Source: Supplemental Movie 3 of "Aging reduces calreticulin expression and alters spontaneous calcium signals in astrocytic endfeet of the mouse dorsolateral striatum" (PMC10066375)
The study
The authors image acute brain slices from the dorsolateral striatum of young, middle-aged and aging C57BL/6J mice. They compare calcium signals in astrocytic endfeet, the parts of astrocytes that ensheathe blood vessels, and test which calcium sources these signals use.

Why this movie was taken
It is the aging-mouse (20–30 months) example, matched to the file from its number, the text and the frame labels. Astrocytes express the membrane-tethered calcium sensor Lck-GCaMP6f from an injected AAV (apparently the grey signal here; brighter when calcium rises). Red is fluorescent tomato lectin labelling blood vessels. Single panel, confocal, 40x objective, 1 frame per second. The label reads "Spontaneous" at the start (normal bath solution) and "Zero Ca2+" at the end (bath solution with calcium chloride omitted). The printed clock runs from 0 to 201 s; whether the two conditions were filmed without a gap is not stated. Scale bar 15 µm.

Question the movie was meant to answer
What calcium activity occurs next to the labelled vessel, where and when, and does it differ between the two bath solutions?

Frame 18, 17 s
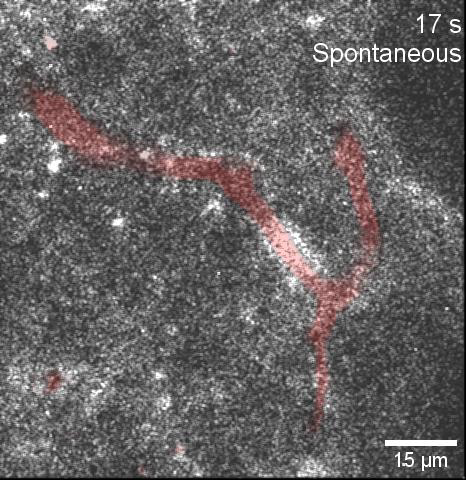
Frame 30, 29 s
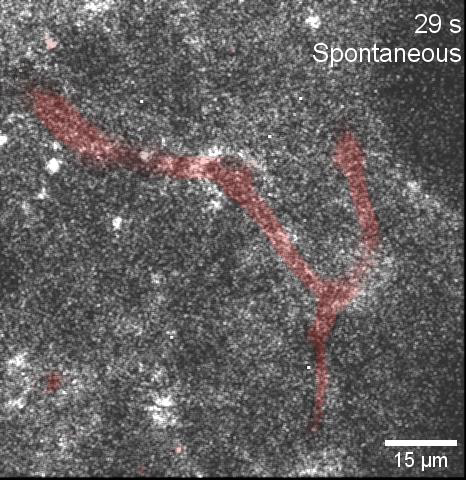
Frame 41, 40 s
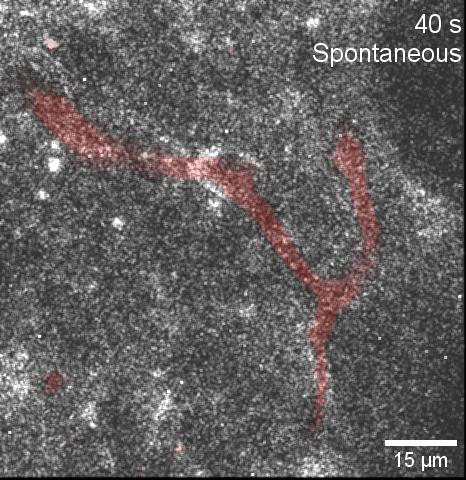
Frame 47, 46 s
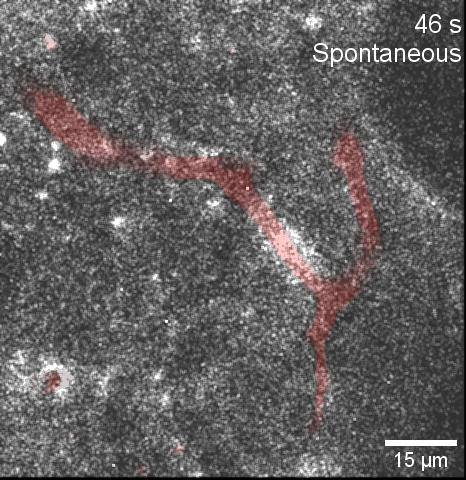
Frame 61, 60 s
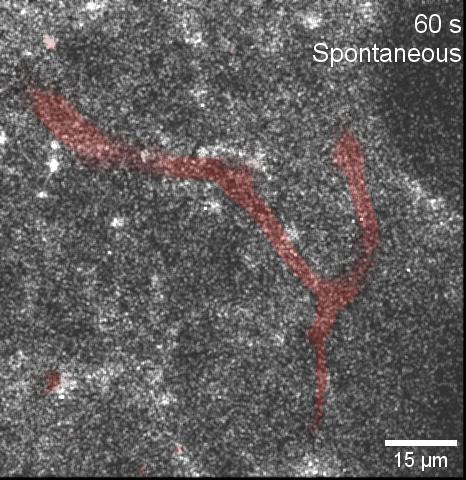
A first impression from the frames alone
Two distant endfoot pairs seem to fire in near-coincidence: limb with cross-cut vessel, and bend with middle stem. By the noted onsets, every full limb onset (16, 45, 75, 164 s) falls within about 1–5 s of a cross-cut vessel onset (12, 44, 70, 167 s). Middle-stem onsets (8, 35, 75, 129, 200 s) all fall within about 10 s of a bend event (high at 0, then 29, 65, 130, 195 s), while the intervening limb is often quiet. The notes treated the 44–45 s pairing as coincidence, but it repeats, including in zero calcium. This could reflect endfeet of one astrocyte contacting two vessels, a gap-junction subnetwork or shared neuromodulatory input. The leader changes (cross-cut first in normal bath, limb first at 164 s), which suits common drive better than a one-way wave. Exceptions are the cross-cut event near 123 s and the bend event near 96 s. The pairing was found post hoc, and similar roughly 30 s intervals could produce it by chance.

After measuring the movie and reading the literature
Distant endfoot pairing not separable from chance
In one slice of aged mouse brain, all four calcium events at one vessel segment began within 6 seconds of an event at another vessel 55 µm away, but so few events, chosen from so many possible pairs, cannot be told from chance.

The tests that would establish coupling either came out against it or cannot be run. Surrogate tests do not pass after correction; a longer recording, single-cell fills and gap-junction block are not available. The same surrogate test has little power for loose coupling, so the verdict is "not shown", not "excluded".

What is seen is clear. In this one field, discrete calcium events hug the vessel at each site, rising 0.2 to 1.3 of baseline against a few percent in the surrounding tissue. Four limb events begin at 16, 44, 75 and 163 s; cross-cut events begin at 11, 44, 69 and 166 s. So 4 of 4 limb events have a partner within 6 s, with a changing leader, as the first reader said. But only 4 of 6 cross-cut events have a limb partner. Only one paired event falls in the calcium-free half.

The second pair is poorer. Five of seven stem onsets fall within 10 s of a bend onset; those at 4.5 and 167 s do not, and two of the five matches are a bump on the splice and a truncated final event. Dropping those gives p = 0.29.

For limb and cross-cut, shifting one site against the other gives p = 0.02-0.04. These pairs were chosen after looking at many. Corrected, p is 0.38-0.40 for five sites, 0.26 without weak events, 0.175 for the reader's four sites and 0.16 for the reader's own times. Both pairs together reach 0.07 on the reader's list, 0.17-0.37 on measured onsets. A wide cross-cut box gives 0.23. Two halves of one limb endfoot pass easily. Simulated coupling with 1 s jitter would nearly always be found, with 2 s jitter 60-79% of the time, but with 4 s jitter only 9-18%.

None of four other movies offered a scorable pair 50 µm or more apart, so there is neither repeat nor control.

Chance is the best reading, at about 70%. Clustered activity across many sites is second: bursts near 63-75 and 162-167 s involve most sites. A shared astrocyte, network or common drive is wholly untested.

The source paper scores sites separately and averages per vessel; no passage or figure examined addresses timing between them. Its Reporting Summary was unreadable. Synchronous slow oscillations in a repeated subset of cells are already published for striatal slices, and evoked endfoot signals have been described as asynchronous. The remainder, pairing of endfeet on separate vessels, is not established here.

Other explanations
1. Loose field-wide co-activation (about 18%). For: clusters at 63-75 s (stem, bend, arm, cross-cut, limb) and 162-167 s (arm, limb, cross-cut, stem); arm-cross and arm-stem correlations (p 0.05-0.06 in one measure each) are near limb-cross (0.04-0.06), so a link would not be specific to the two pairs; striatal slice synchrony is published. Against: nothing survives correction; bend and limb are out of phase.
2. One astrocyte on both vessels, or a gap-junction subnetwork (about 8%). For: 44 s pair is simultaneous; change of leader. Against: 3-6 s lags in 3 of 4 events; no connecting process seen. Needs cell fills and blockers; neither can be run here.
3. One-way wave (about 3%). Against: leader changes; corridor silent, though only the straight path in one focal plane was tested.
4. Imaging artefact such as focus or brightness steps (about 1%). Against: background changes 2-4% and sites are out of phase.

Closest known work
PMC3893197 (opened), nearest: acute striatal slices; slow spontaneous Ca2+ oscillations in putative neurons and astrocytes are synchronous above a Monte Carlo chance level, a specific population joins repeatedly, TTX reduces it. Same: striatum, slice, slow spontaneous events, repeated co-activation of a subset. Differs: cell-level, not endfeet; several slices; no zero-calcium pairing. Left as new, only if real: the same between endfeet on separate vessels.
PMC7758506 (opened): awake cortex; whisker-evoked endfoot Ca2+ is heterogeneous and described as asynchronous across astrocytes in one field. Points towards independence; evoked and cortical.
PMC12204480 (opened): in vivo soma-pair correlation falls with distance in control mice; the pairwise analysis is of somas, not endfeet.
PMC10066375: source, opened.
PMC4632942: abstract opening only, not opened.

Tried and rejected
Level and onset correlations, zero-lag tested and lag search described only; pairwise onset tests; correction over all pairs, corridor kymograph, pixel correlation maps; alternative boxes; exclusion of weak and edge events, four-site and reader's-list corrections, joint two-pair test, corrected power; traces from three other movies and Movie 7. The earlier 0.998 power was for an uncorrected threshold and 2 s jitter and is replaced by a check. No distant pair survived; not run because impossible here: full 10 min recording, cell fills, gap-junction block.

